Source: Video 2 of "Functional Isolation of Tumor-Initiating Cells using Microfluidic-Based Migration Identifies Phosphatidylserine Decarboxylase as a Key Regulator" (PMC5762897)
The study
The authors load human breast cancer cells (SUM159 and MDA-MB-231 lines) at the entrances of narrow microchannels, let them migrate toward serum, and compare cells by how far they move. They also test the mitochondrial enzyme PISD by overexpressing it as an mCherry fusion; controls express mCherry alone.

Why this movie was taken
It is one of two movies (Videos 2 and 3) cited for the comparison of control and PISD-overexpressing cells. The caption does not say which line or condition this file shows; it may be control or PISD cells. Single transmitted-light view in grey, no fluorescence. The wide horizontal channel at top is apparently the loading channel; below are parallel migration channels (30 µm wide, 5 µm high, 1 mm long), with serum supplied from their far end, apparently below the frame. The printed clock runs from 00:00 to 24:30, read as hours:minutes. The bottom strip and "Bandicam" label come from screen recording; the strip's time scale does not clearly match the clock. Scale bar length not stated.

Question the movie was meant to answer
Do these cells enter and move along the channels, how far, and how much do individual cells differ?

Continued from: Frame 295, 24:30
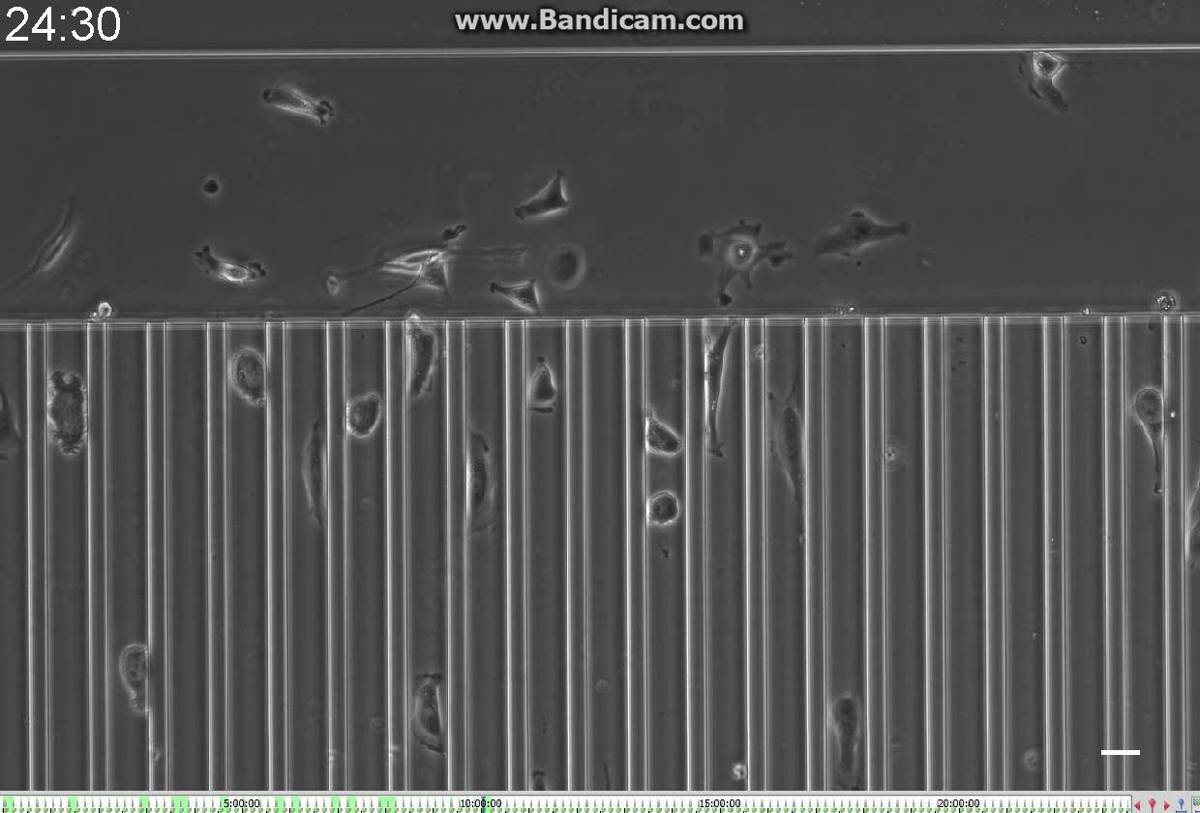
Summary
These breast cancer cells travel by coupling front protrusion to adhesion and rear release, probably driven by actin assembly and myosin contraction under a low ceiling. At 00:00 they crowd the mouths, with a few partly inside. By 00:45 some enter while others withdraw, so entry begins reversibly. The leader covers about 240 µm between 01:40 and 05:10 and is gone by 06:00. From 07:20 to 12:45 rankings change: a left entrant speeds up and exits, the right-edge runner slows just as it is about to leave, and others change shape with little gain. That runner throws a process backward by 11:15, crawls back until about 14:25, stops, and heads toward serum again by 17:15. From 14:25 onward, many cells advance by stretching, then drawing in the rear; fronts that recoil cancel the gain. Rounded cells repeatedly respread. At 24:30 more than fifteen cells occupy visible channels at very different depths, while several chamber cells remain outside, including a disc-shaped one with competing arms.

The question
The movie answers this partly. Cells clearly enter and move: the channels hold no spread cells beyond the entrances at 00:00, but contain cells at many depths by 14:25 and 24:30. Individual differences are large. The leader crosses the visible depth, roughly 330 µm, by 06:00, and the second cell from the left gains about 150 µm from 18:30 to 24:30. A compact cell near the mouth left of middle barely moves between 14:25 and 24:30. Maximum distance stays unknown because fast cells leave view and only about the first third of each channel is visible. Distances are firmer than speeds: speeds use the printed clock, but the recorder's own time strip advances only about 9.5 h, which would make them about 2.6 times higher. In the companion Video 3 no cell is seen crossing the visible depth and the deepest stays near 170 µm, so the two movies differ. With neither condition stated, PISD's effect cannot be judged from them.

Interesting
First, the right-edge runner reverses (starting by 11:15), stops by 15:50, then resumes toward serum by 17:15. This could mean spontaneous polarity switching or local gradient loss. I am confident of the turn and of identity, since its rear edge stays visible throughout the turn; the cause is open. Imaging the whole channel with a Rac reporter and a gradient tracer dye would test it.

Second, rear and front often move out of phase, as in the middle-channel cell by 14:10 and the two-pronged cell by 15:50, so adhesion release may limit speed. The pattern is clear; the mechanism is a guess. Labelled paxillin and myosin light chain, with mild myosin or focal adhesion kinase inhibition, would test it.

Third, cells round and respread without visible division, including the upper shared-channel cell (18:05 to 20:00, then again from 20:40). Unstable adhesion seems likelier than mitosis, with moderate confidence, because brief events could be missed. A chromatin label and adhesion reporter would separate them; varying wall coating would test anchorage.

